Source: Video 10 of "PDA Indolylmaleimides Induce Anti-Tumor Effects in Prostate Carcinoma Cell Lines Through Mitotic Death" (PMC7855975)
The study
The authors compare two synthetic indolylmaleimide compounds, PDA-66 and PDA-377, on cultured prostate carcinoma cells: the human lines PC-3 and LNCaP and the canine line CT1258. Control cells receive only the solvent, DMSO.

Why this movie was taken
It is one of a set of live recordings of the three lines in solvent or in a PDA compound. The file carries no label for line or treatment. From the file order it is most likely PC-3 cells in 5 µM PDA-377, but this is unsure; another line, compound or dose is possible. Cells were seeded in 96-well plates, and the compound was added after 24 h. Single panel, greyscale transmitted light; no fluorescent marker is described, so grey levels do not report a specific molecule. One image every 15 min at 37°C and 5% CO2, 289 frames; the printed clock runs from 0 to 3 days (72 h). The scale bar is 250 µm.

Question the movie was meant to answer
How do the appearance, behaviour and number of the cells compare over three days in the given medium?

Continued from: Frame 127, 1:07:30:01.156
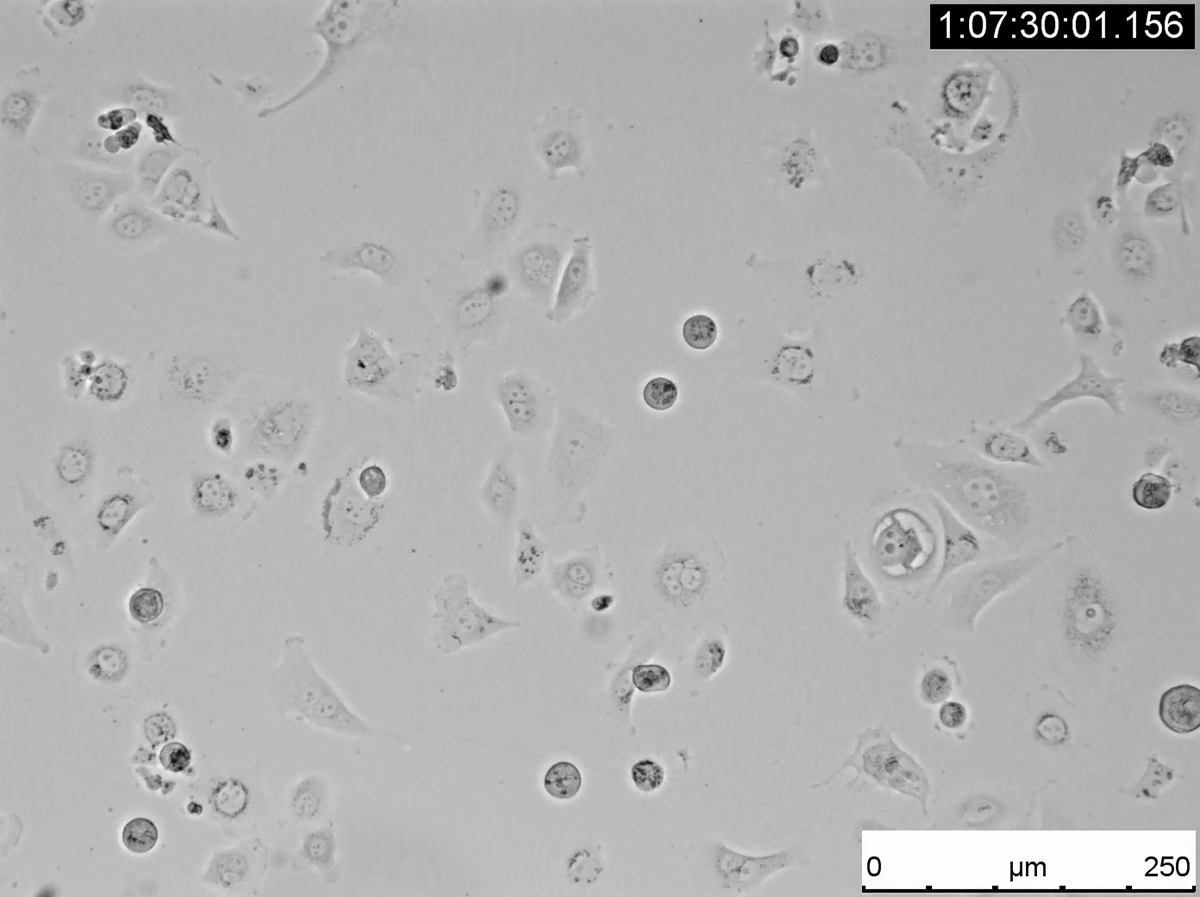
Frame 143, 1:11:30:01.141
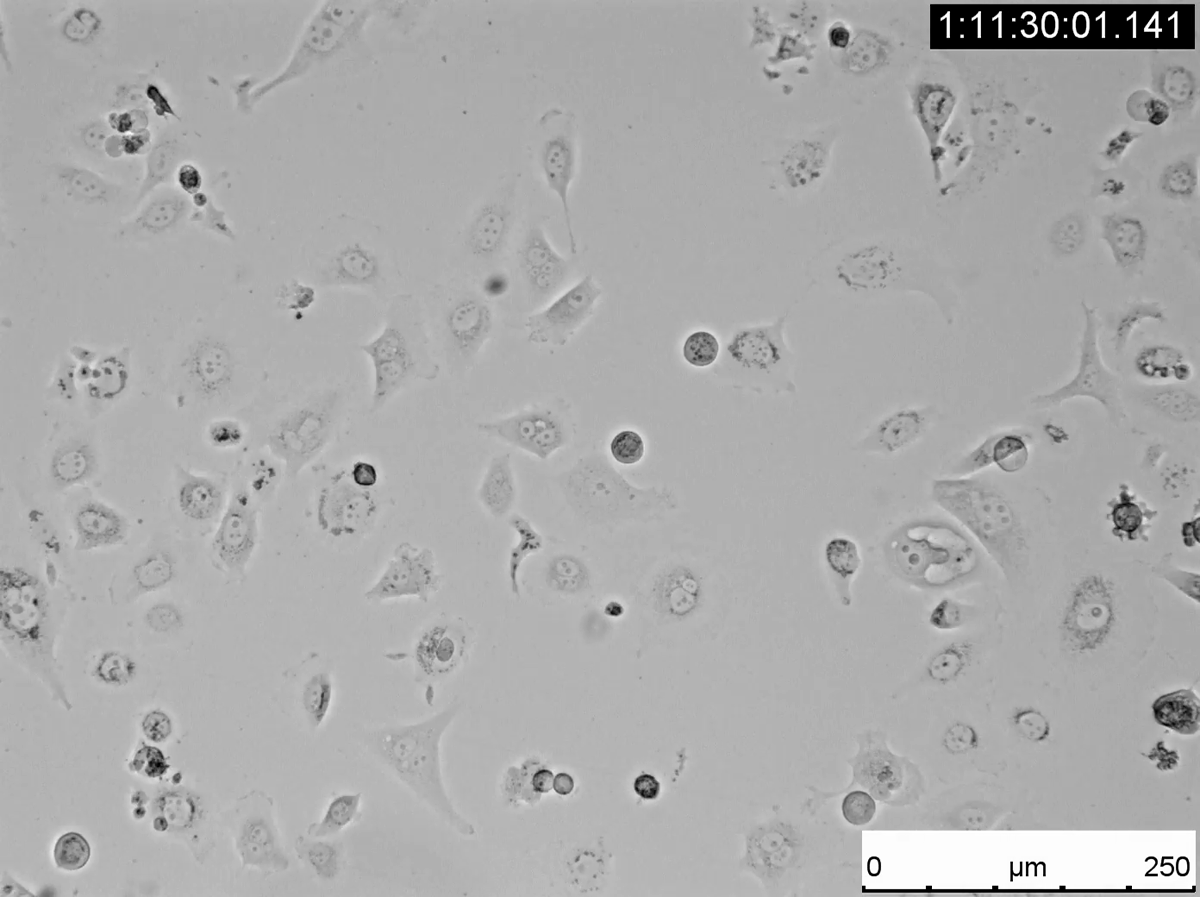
Rounded cells leave by several routes over these four hours, successful cleavage, blebbing and probable death, so division is impaired rather than stopped. The two probable daughters at lower right flatten and reveal nuclei by 1:08:45, which confirms that division. A sphere at left first contracts irregularly at 1:07:45, then appears as two touching round cells at 1:08:15 and spreads by 1:08:45.

Other cells exit violently. The collapsed upper right-border cell re-spreads around round inclusions, favouring slippage or faulty cleavage over apoptosis. A lower-central sphere beside a spindle-shaped cell breaks up by 1:10:15, then becomes one flat cell around a dark round inclusion by 1:11:30. The sphere that rounded at 1:06:30 in the lower centre has split into small round bodies and a granular patch by 1:11:30, after about five hours. Its granular neighbour, round since 1:07:30, instead shrinks and darkens from about 1:08:45 without blebbing or spreading, so it is probably dying. The giant right-border sphere turns lobed by 1:08:45 but has not re-spread. One mid-field sphere is still undivided after more than 13 hours.

A flat cell beside the multi-nucleolated one rounds by 1:09:30; a crawling neighbour then apparently tows it. The vacuolated cell elongates as its vacuoles enlarge, probably by fusion, and stays attached.

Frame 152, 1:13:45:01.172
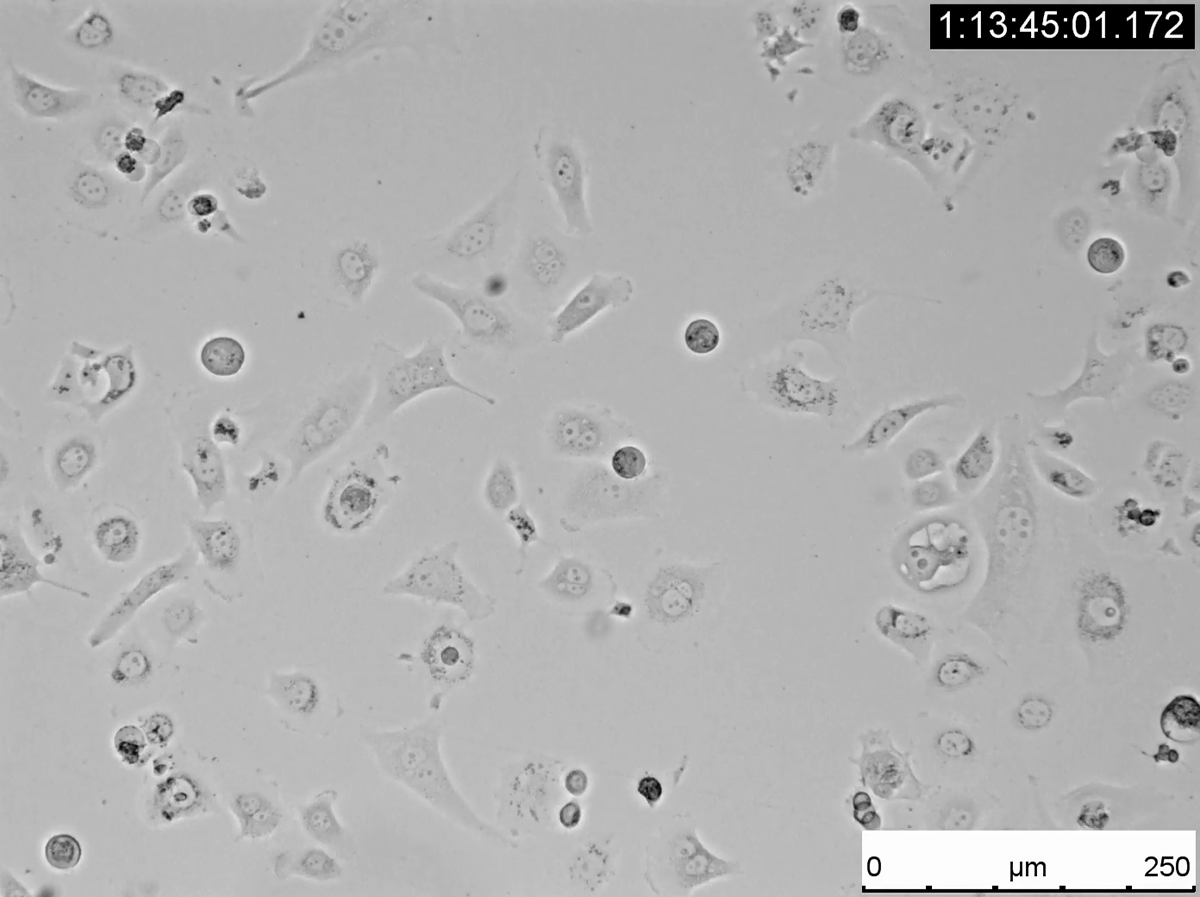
Division machinery works in at least one more cell: the sphere being carried beside the multi-nucleolated cell shows a faint internal bar at 1:12:00, possibly a chromosome plate. It is two touching round cells by 1:13:00, and these are flattening by 1:13:30. It took roughly three and a half hours from rounding to cleavage, without beading, so its spindle was probably delayed but competent. The sphere at lower right changes abruptly into small touching bodies between 1:13:30 and 1:13:45; cleavage or fragmentation is undecided.

Entry also continues: a flat cell near the right border rounds by 1:12:00, and one at left by 1:13:00. The long-delayed mid-field sphere stays undivided past 15 hours, and the giant right-border cell remains unspread with a clear blister.

The vacuolated cell becomes compact again, its vacuoles now separated by thin cytoplasmic strands. A dark body beside a granular cell left of centre ends up apparently within its outline, possibly engulfment of a dying cell, though overlap could look the same.

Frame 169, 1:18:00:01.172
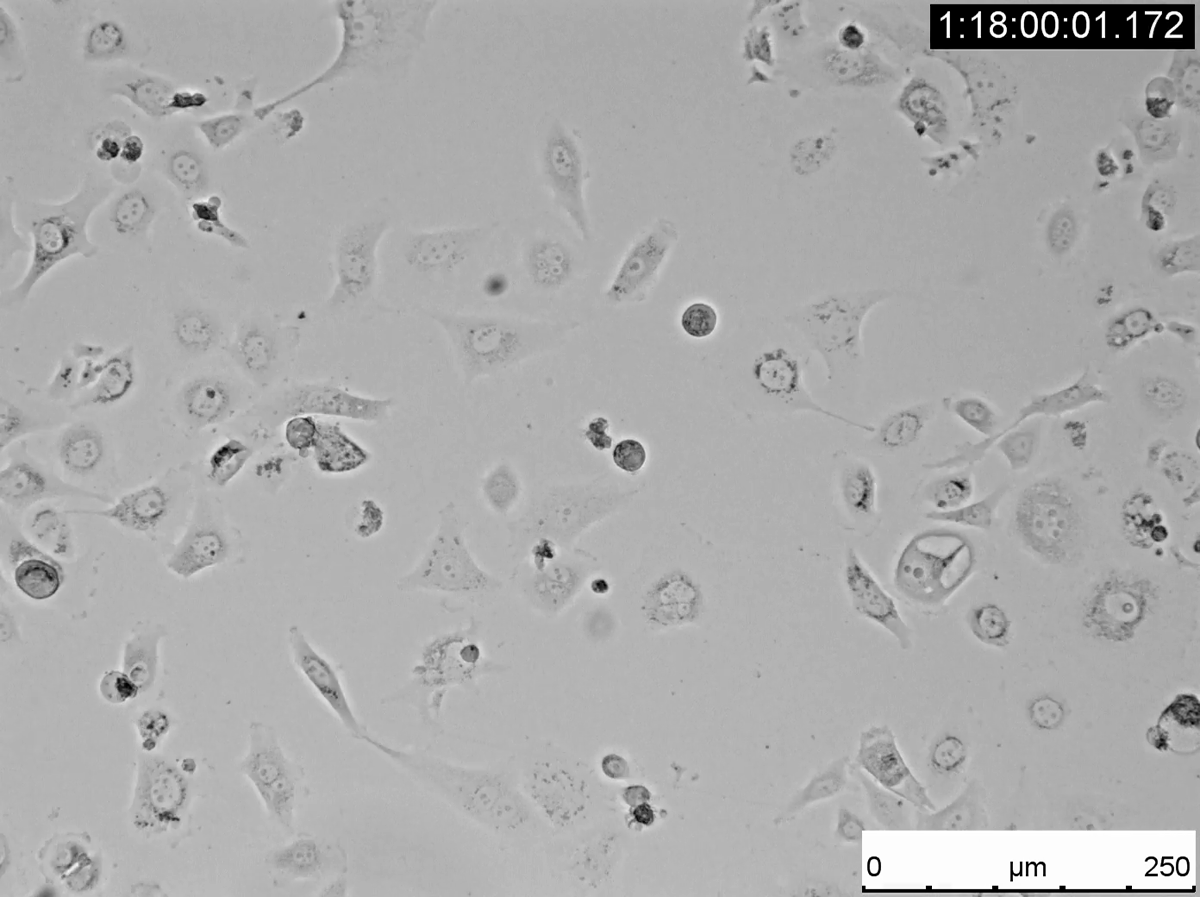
Shortly rounded cells again divide cleanly while longer-rounded ones bleb, as a delayed or marginal spindle would predict, though an upper-left sphere earlier cleaved after about nine hours. The left sphere that rounded by 1:13:00 shows a central bar, probably a chromosome plate, cleaves between 1:16:00 and 1:16:30 with small polar blebs, and its two daughters are flat by 1:17:15. The lower-left sphere, round since 1:07:30, instead breaks into lobes by 1:16:30 and later begins re-spreading around inclusions, which fits slippage or faulty cleavage. The mid-field sphere stays undivided past 19 hours.

Some cells collapse straight from the flat state. The elongated cell left of centre becomes a dark, spiky sphere by 1:15:00, with granular debris nearby afterwards. The flat cell above the second mid-field sphere is replaced by dark, shrinking lobes by 1:16:00. Apoptosis is likely, perhaps from damage after an earlier faulty division, though neither cell's history is traced here.

The granular cell left of centre drops the dark body it carried, now a granular remnant behind it by 1:18:00, so that body was attached or expelled rather than digested. A large cell at the left border rounds by 1:14:15. The giant right-border cell still has not re-spread, making death likelier. The vacuolated cell survives, stretched around a few large, apparently merging vacuoles.

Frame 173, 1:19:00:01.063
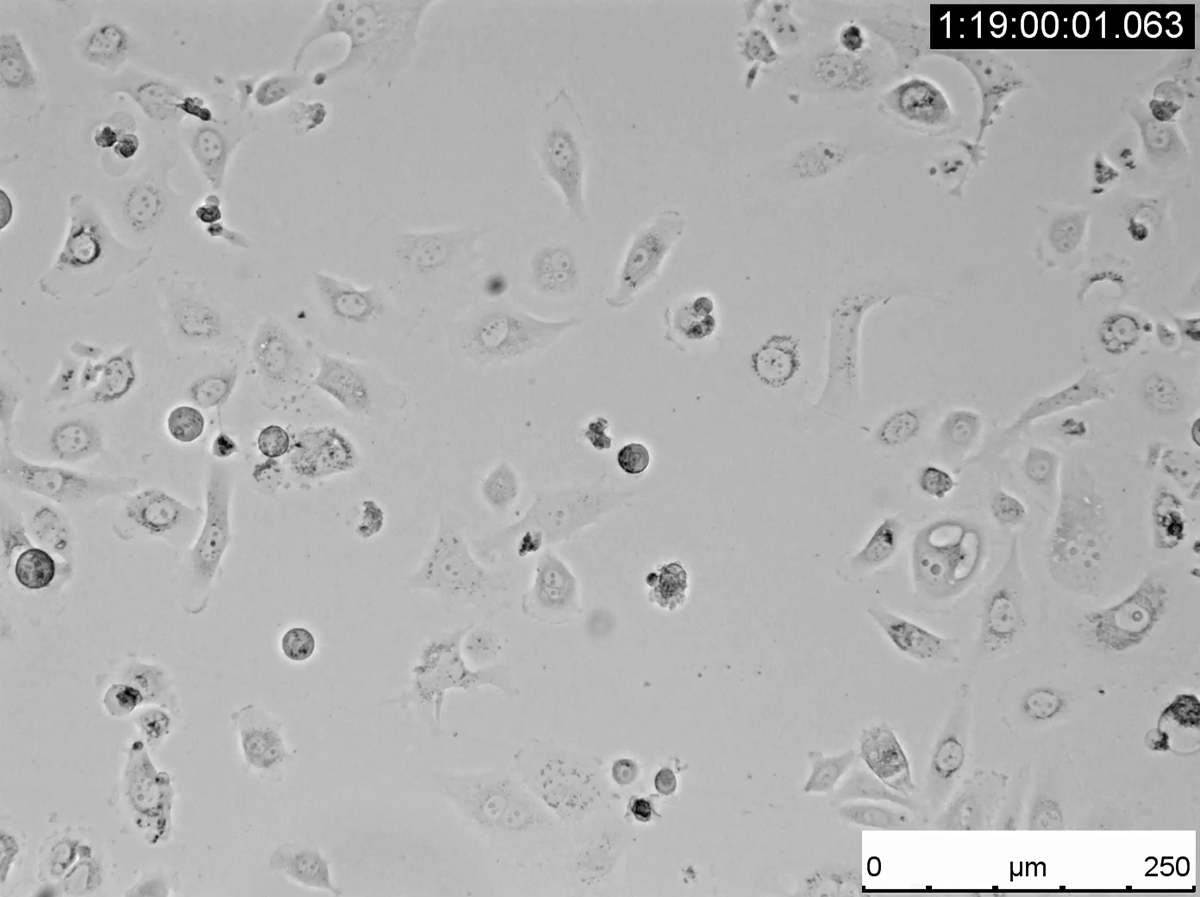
A very long-delayed cell finally leaves the rounded state, and again by blebbing. The mid-field sphere that rounded by 22:00 is intact at 1:18:15, lobed by 1:18:30, and ringed by a thin skirt from 1:18:45. After about 20 hours this fits mitotic slippage or faulty cleavage, though death is not excluded until it spreads. The second mid-field sphere stays undivided.

Entry continues meanwhile: a flat cell at left rounds by 1:18:15, and the lower-left spindle cell goes from elongated at 1:18:30 to a sphere by 1:19:00, briefly leaving two thin tails, probably retraction fibres. Mitosis is likely but unproven.

A flat cell right of the central group instead collapses within 15 minutes into a blebbed mass, so apoptosis is likely. Its history is known: it is the mid-field cell whose two bodies re-merged around a cluster of nuclear compartments at 14:45, so it lived about 28 hours with that abnormal nucleus before dying. Slippage can therefore postpone death rather than prevent it. At left, a crawling cell pulls away from a dark body but stays tethered, suggesting attachment rather than full engulfment. The vacuolated cell's compartments shrink and round up, with more cytoplasm between them, so vacuole enlargement is probably reversible.

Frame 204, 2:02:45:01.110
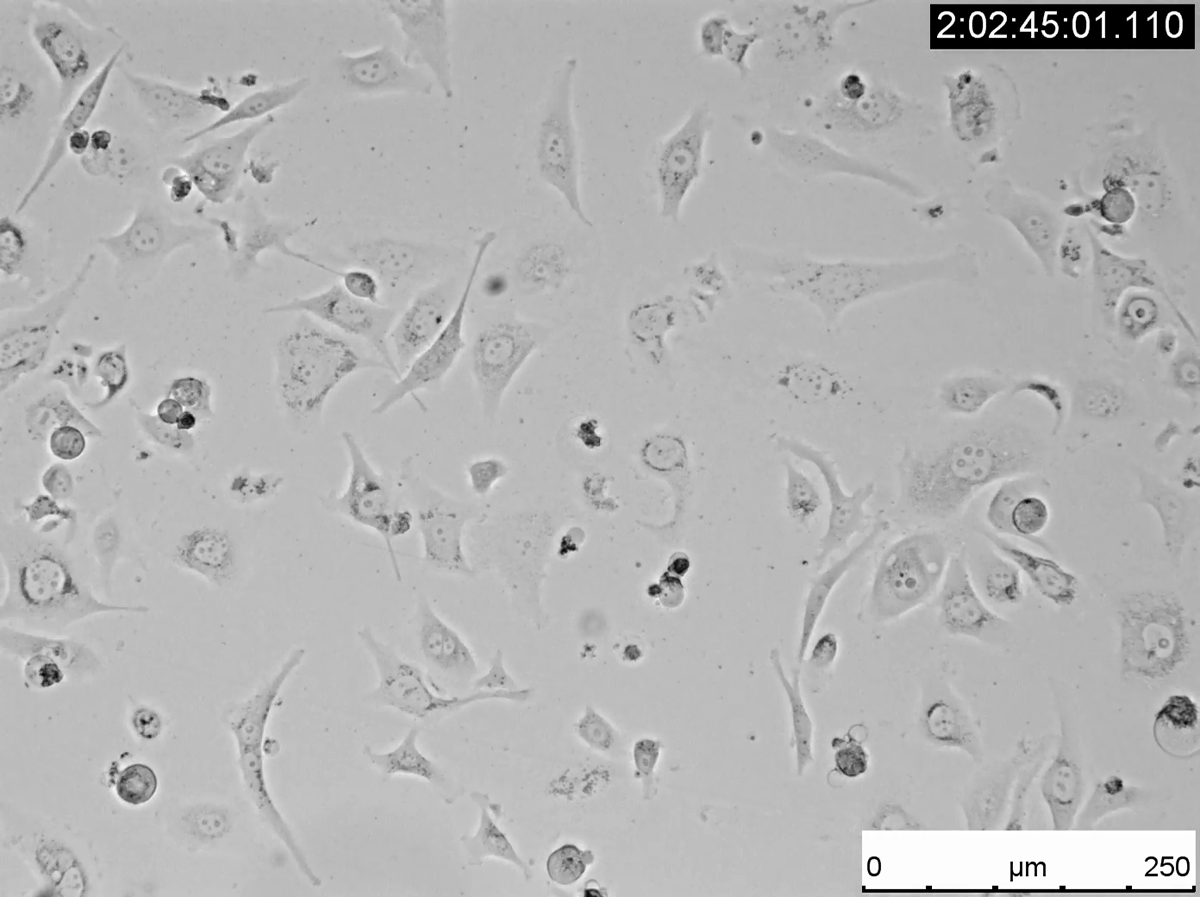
The most delayed cells survive their failed mitoses, and others still divide. The second mid-field sphere beads by 1:19:15 after about 17 hours, and by 1:21:15 both it and its earlier partner have become one large flat cell beside a small, granule-rich body that also spreads. Grossly unequal cleavage, or slippage that pinches off a fragment, fits better than death, though nuclear number is unreadable. The large left-border sphere is spread by 1:20:15 around a big, multi-nucleolated nucleus, consistent with polyploidy. By contrast, the lower-left sphere that was a spindle cell until 1:18:30 becomes two touching cells by 1:22:15, which are spreading apart by 1:23:00.

A cell that failed one mitosis can round again: the large lower-left cell with several nucleoli, which beaded and re-spread early on day two after hours as a sphere, is flat at 1:20:45 but spherical from 1:21:15. Some 16 flat hours separate the two roundings, long enough for a new mitotic entry, though weak attachment or toxicity remains possible. The collapsed granular cell stays as dark fragments, supporting death.

Many flat cells now stretch into long spindles, so interphase polarity persists. The vacuolated cell has nearly cleared its vacuoles and spread, so vacuolation was not terminal in itself.

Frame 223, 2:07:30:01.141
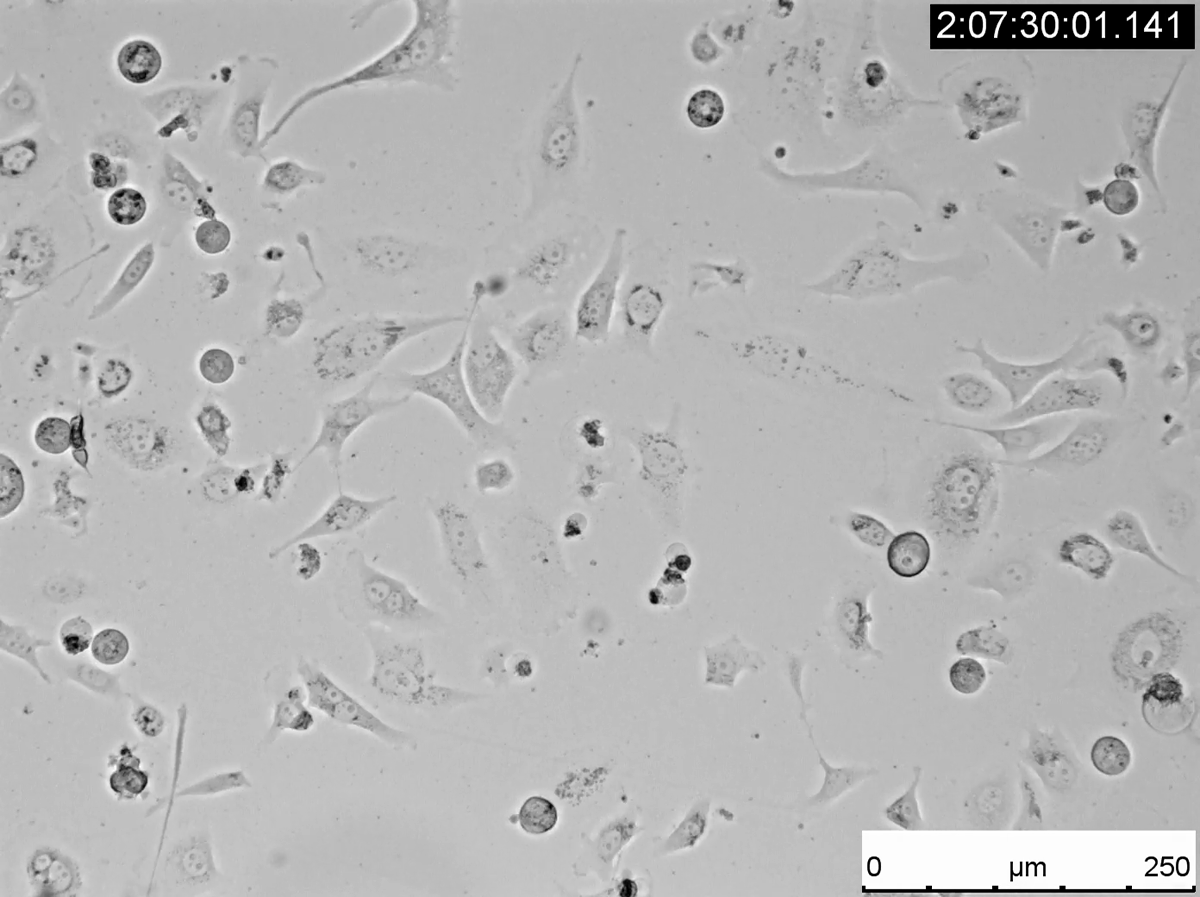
A new wave of rounding passes through the culture, and one cell completes division at a nearly normal pace. The spindle cell left of centre, near granular debris, is still flat at 2:04:15, rounded by 2:04:30, two overlapping bodies by 2:06:00 and two spreading cells by 2:06:45. Under two hours from rounding to cleavage suggests a competent spindle and contractile ring, so the impairment varies widely between cells.

Many others have just rounded: smooth spheres have roughly doubled. The upper-centre spindle cell and a flat cell at left round between 2:06:45 and 2:07:30, which fits mitotic entry, probably including cells that slipped earlier. The formerly vacuolated cell, free of vacuoles since about 2:04:00, also pulls in and is spherical by 2:07:30. Its nucleoli are still visible as it rounds, so its nucleus is probably intact and this contraction may not be mitotic.

Other exits look worse. At left, a sphere whose flat neighbour rounds beside it by 2:05:00 crumples by 2:06:00 and shrinks to a dark, spiky remnant, probably dying. The lower-left sphere, round since about 1:21:15, becomes lobed by 2:07:30, its fate open. The giant right-border cell still does not re-spread.

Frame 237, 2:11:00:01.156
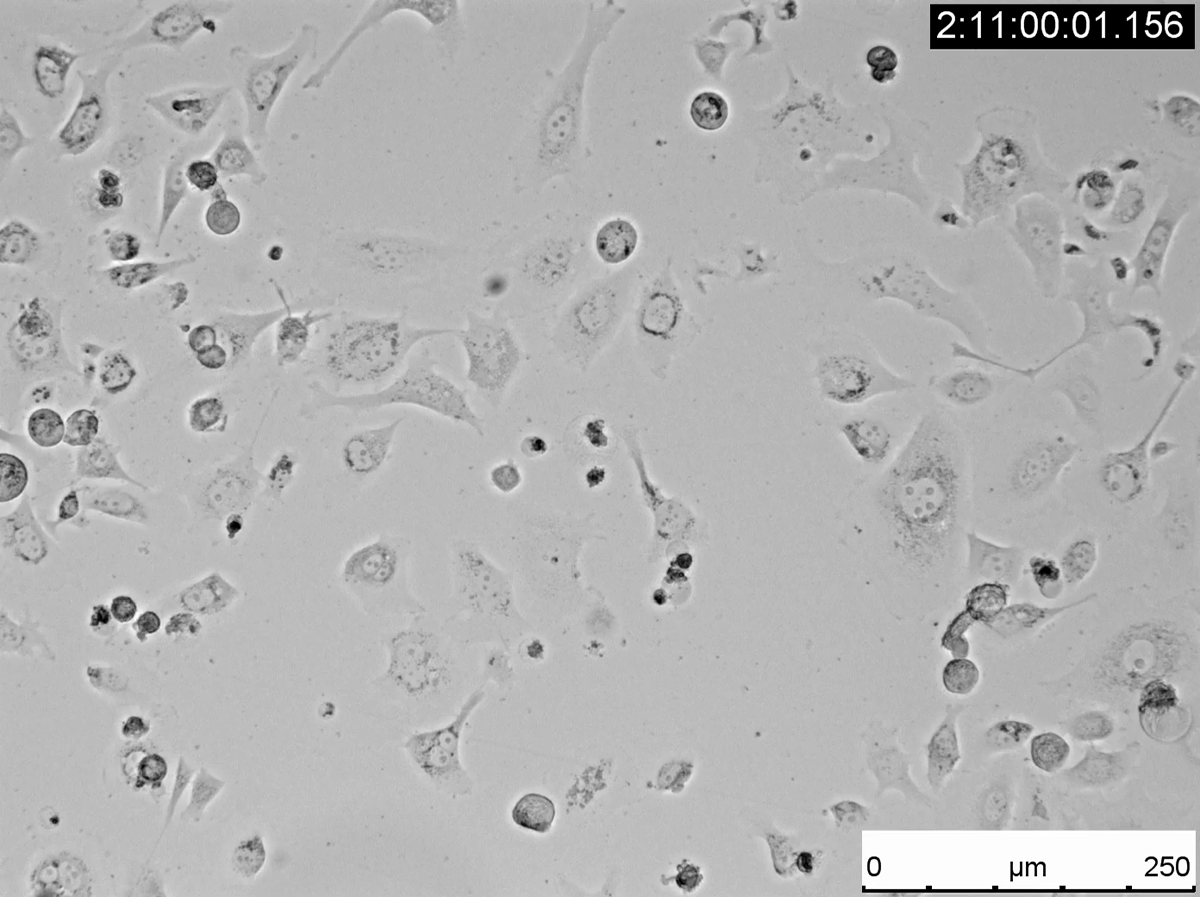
The recent wave of rounded cells now resolves, and several succeed in cleaving. The granular upper-left sphere becomes two separate cells by 2:08:30, both flat now, and the one below it splits by 2:09:45. At lower right, one of two adjacent spheres yields a pair by 2:10:30 that is already spreading. The sphere left of the central group is two touching round cells by 2:10:45, after about 3.5 hours. Their spindles and contractile rings therefore work, while other spheres still wait.

The formerly vacuolated cell instead elongates by 2:08:00, becomes bone-shaped, then ends as a bulb with a tail and no daughters. Uneven actomyosin tension in a weakly attached cortex is likely; because its nucleoli were visible as it rounded, this is probably injury or detachment rather than mitosis, though failed cleavage is not excluded.

A flat cell at upper right rounds by 2:08:00 with a spiky outline and darkens into lobes, probably apoptosis. The spiky left-hand remnant has rounded again, so its death is uncertain. A new upper-centre sphere forms by 2:11:00.

